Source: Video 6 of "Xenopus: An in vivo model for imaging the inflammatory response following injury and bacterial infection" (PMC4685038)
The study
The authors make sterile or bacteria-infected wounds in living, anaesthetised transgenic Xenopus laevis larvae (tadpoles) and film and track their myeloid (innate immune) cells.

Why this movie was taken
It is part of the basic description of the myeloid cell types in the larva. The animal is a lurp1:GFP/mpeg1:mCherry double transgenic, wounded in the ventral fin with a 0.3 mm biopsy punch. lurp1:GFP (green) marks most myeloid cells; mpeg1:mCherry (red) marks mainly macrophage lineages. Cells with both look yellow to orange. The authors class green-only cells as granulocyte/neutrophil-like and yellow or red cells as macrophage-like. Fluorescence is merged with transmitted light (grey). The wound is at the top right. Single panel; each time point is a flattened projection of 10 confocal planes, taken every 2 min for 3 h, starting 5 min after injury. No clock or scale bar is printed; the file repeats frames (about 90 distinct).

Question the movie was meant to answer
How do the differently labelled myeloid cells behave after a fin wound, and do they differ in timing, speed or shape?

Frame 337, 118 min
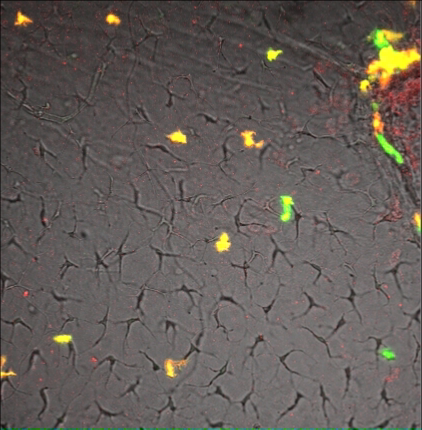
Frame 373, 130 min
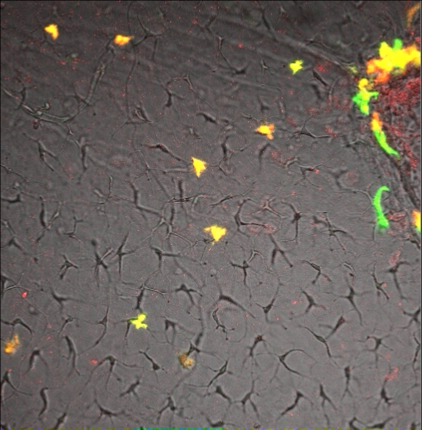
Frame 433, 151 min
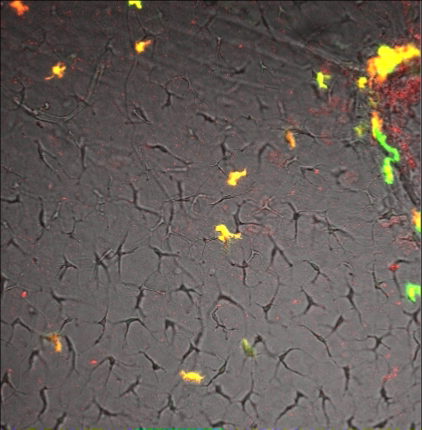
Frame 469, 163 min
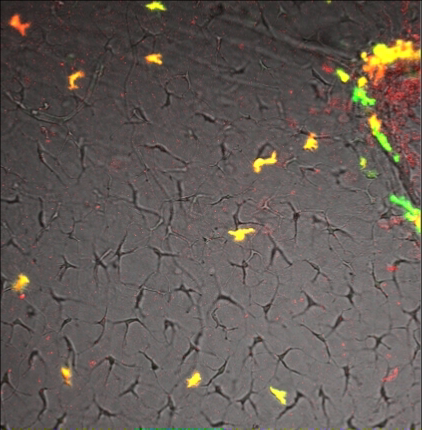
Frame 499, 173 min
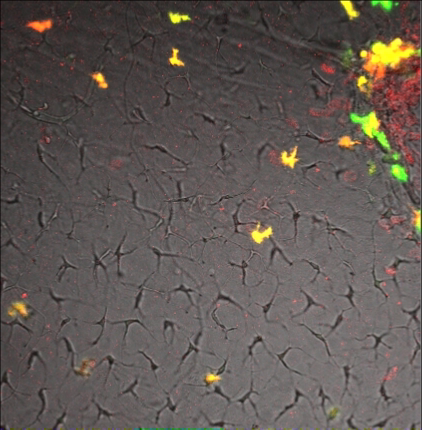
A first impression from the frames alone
Diffuse, stationary mCherry-channel patches become more extensive beside the wound. Seen: roughly cell-sized patches without lurp1 signal become more extensive from about 100-113 min. One compact patch near the cluster grows clear by about 144-159 min and stays put to the end. Other signal outlines stretched or branched mesenchymal cells. Distant fin changes much less. They do not crawl like myeloid cells. Inference: they could be epidermal or mesenchymal cells undergoing stress or death, autofluorescent products, or mCherry released by damaged macrophages and taken up by neighbours. This would be a slow non-myeloid response that the marker comparison was not designed to capture.

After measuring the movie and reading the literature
Some red patches near wound brighten late
In one wounded tadpole fin, 5 of 12 faint red cell-sized patches lying within about 250 micrometres of the wound grew brighter late in the movie while none of 29 small red specks did, but refocusing has not been excluded and the cause is unknown.

What would settle this finding cannot be done with a merged movie: no single planes, no non-transgenic or unwounded control, no death dye. What follows is therefore about a signal, not its cause.

Beside the punch wound lie dim red bodies about one cell wide, without GFP. The first reader thought such patches become more extensive from about 100 min. Most are there from the start, and some become brighter. Choosing objects only from the first hour, 5 of 12 cell-sized patches within 200 px of the wound rose, 3 fell, and none of 6 farther away rose. None of 29 small specks rose. The specks, a falling far background and a macrophage red level that ends where it began argue against a display or gain change. But the near-far difference (p about 0.09) and the distance trend (p 0.14) are not significant.

Among 12 sites picked by hand with the late frames in view, 8 brightened about 1.9-fold or more, or appeared. Their onsets ran from 89 to 149 min. Two of these eight, N8 and N10, did not rise at their early positions in the unbiased test, and one is 250 px away. Patch area hardly spread, and the outlining of branched mesenchymal cells was not convincing.

Two explanations are nearly even. Resident fin or epidermal cells may gain red autofluorescence when stressed or damaged. The same paper shows red melanophore debris in a larva without mCherry, and stressed human keratinocytes gain red signal in culture. Alternatively, the tissue may have shifted in depth. Planes were 12-24 um apart, image sharpness drifted, and recording apparently restarted at 65 and 125 min, with small upward steps in 7 of 8 patches at the second. Two patches, N1 and N2, climbed mainly between restarts, which refocusing at a restart does not explain; slow drift could. Some patches look more compact by eye, but measured area does not support condensation: 6 of 8 grew at a fixed threshold.

Uptake of macrophage mCherry is less likely as a general cause, since 4 of 8 rose with no earlier GFP-cell contact; two rose 12-18 min after one.

Video 8, the only comparable movie, showed no brightening patches, a weak negative. The paper's text and figures that I opened, including Figs 1G and 2D for the double transgenics, do not mention them. Fig. 1G matches frame 1 but is labelled one hour, so the clock is uncertain.

Overall: a late brightening of some patches in one animal, cause undetermined. Red-only objects near wounds need a non-transgenic control before being counted as macrophages.

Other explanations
1. Focus or tissue-height change, about 38%, nearly as likely. FOR: 10 planes over 120-240 um means steps of about 12-24 um, a cell or more; transmitted sharpness drifts 0.083 to 0.092; recording steps at 65 and 125 min, with small upward patch steps at 125 min in 7 of 8; some patches rise while others fall, as a shift in depth would give; ring-to-solid change fits refocusing. AGAINST: N1 and N2 rise gradually mid-block; onsets are staggered; specks do not follow, but may lie at another depth. Not excluded.
2. mCherry uptake from damaged macrophages, about 8%. Of 8 risers, 4 had no GFP-positive contact before onset (N2, N3, N4, N8), 2 only long before (N1 44 min, N5 104 min), and 2 shortly before (N9, N10, 12-18 min). The last two fit uptake; soluble mCherry is not excluded.
3. Weak mpeg1:mCherry in GFP-negative myeloid or ectoderm-derived cells, about 9%. FOR: authors count about 5% GFP-negative/mCherry-positive cells. AGAINST: dim, hardly moving.
4. Display scaling, gain or compression, about 5%. AGAINST: background and 29 specks do not rise together. Units are not calibrated.
Laser exposure plus wounding cannot be separated.

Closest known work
Nearest opened: PMC4685038 (source), Video 9: melanophore debris fluoresces red in a lurp1:GFP larva. Same: injured tadpole tissue red without mCherry. Differs: laser-killed pigment cell, already bright at 30 min.
PMC7221974 (opened, passages): UV or H2O2 raises autofluorescence of human keratinocytes, reaching the red. Same: stressed epidermal-type cells. Differs: culture, 5-15 h, no wound.
PMC7237208 (opened, passages): mpeg1-positive ectoderm-derived metaphocytes in zebrafish skin. Differs: highly motile, no wound time course.
PMC12897640 (opened, passages): autofluorescent Tyr-deficient melanophores in X. tropicalis. Differs: green, mutant pigment cells, mCherry band advised as clean.
PMC6602581, PMC6167316, PMC5790375: openings only, not opened; zebrafish fin injury, no red patches mentioned there.
Left as new, if real: late red brightening of some GFP-negative patches beside a fin punch wound, in one animal.

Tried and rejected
Global red rise: rejected, background falls. Restart step as sole cause: rejected for N1 and N2 only. Macrophage contact as a general trigger: 4 of 8 rose with no prior contact. Distance gradient: p 0.14, not supported. Near/far count: p about 0.09, not supported. Condensation: area measurement against it (6 of 8 larger). Spread of patch area: weak near the wound, decline at 180-260 px. N8 and N10: not rising in the unbiased aperture. Whole mesenchymal cells filling with red: not convincing. Repeat in Video 8: not found.

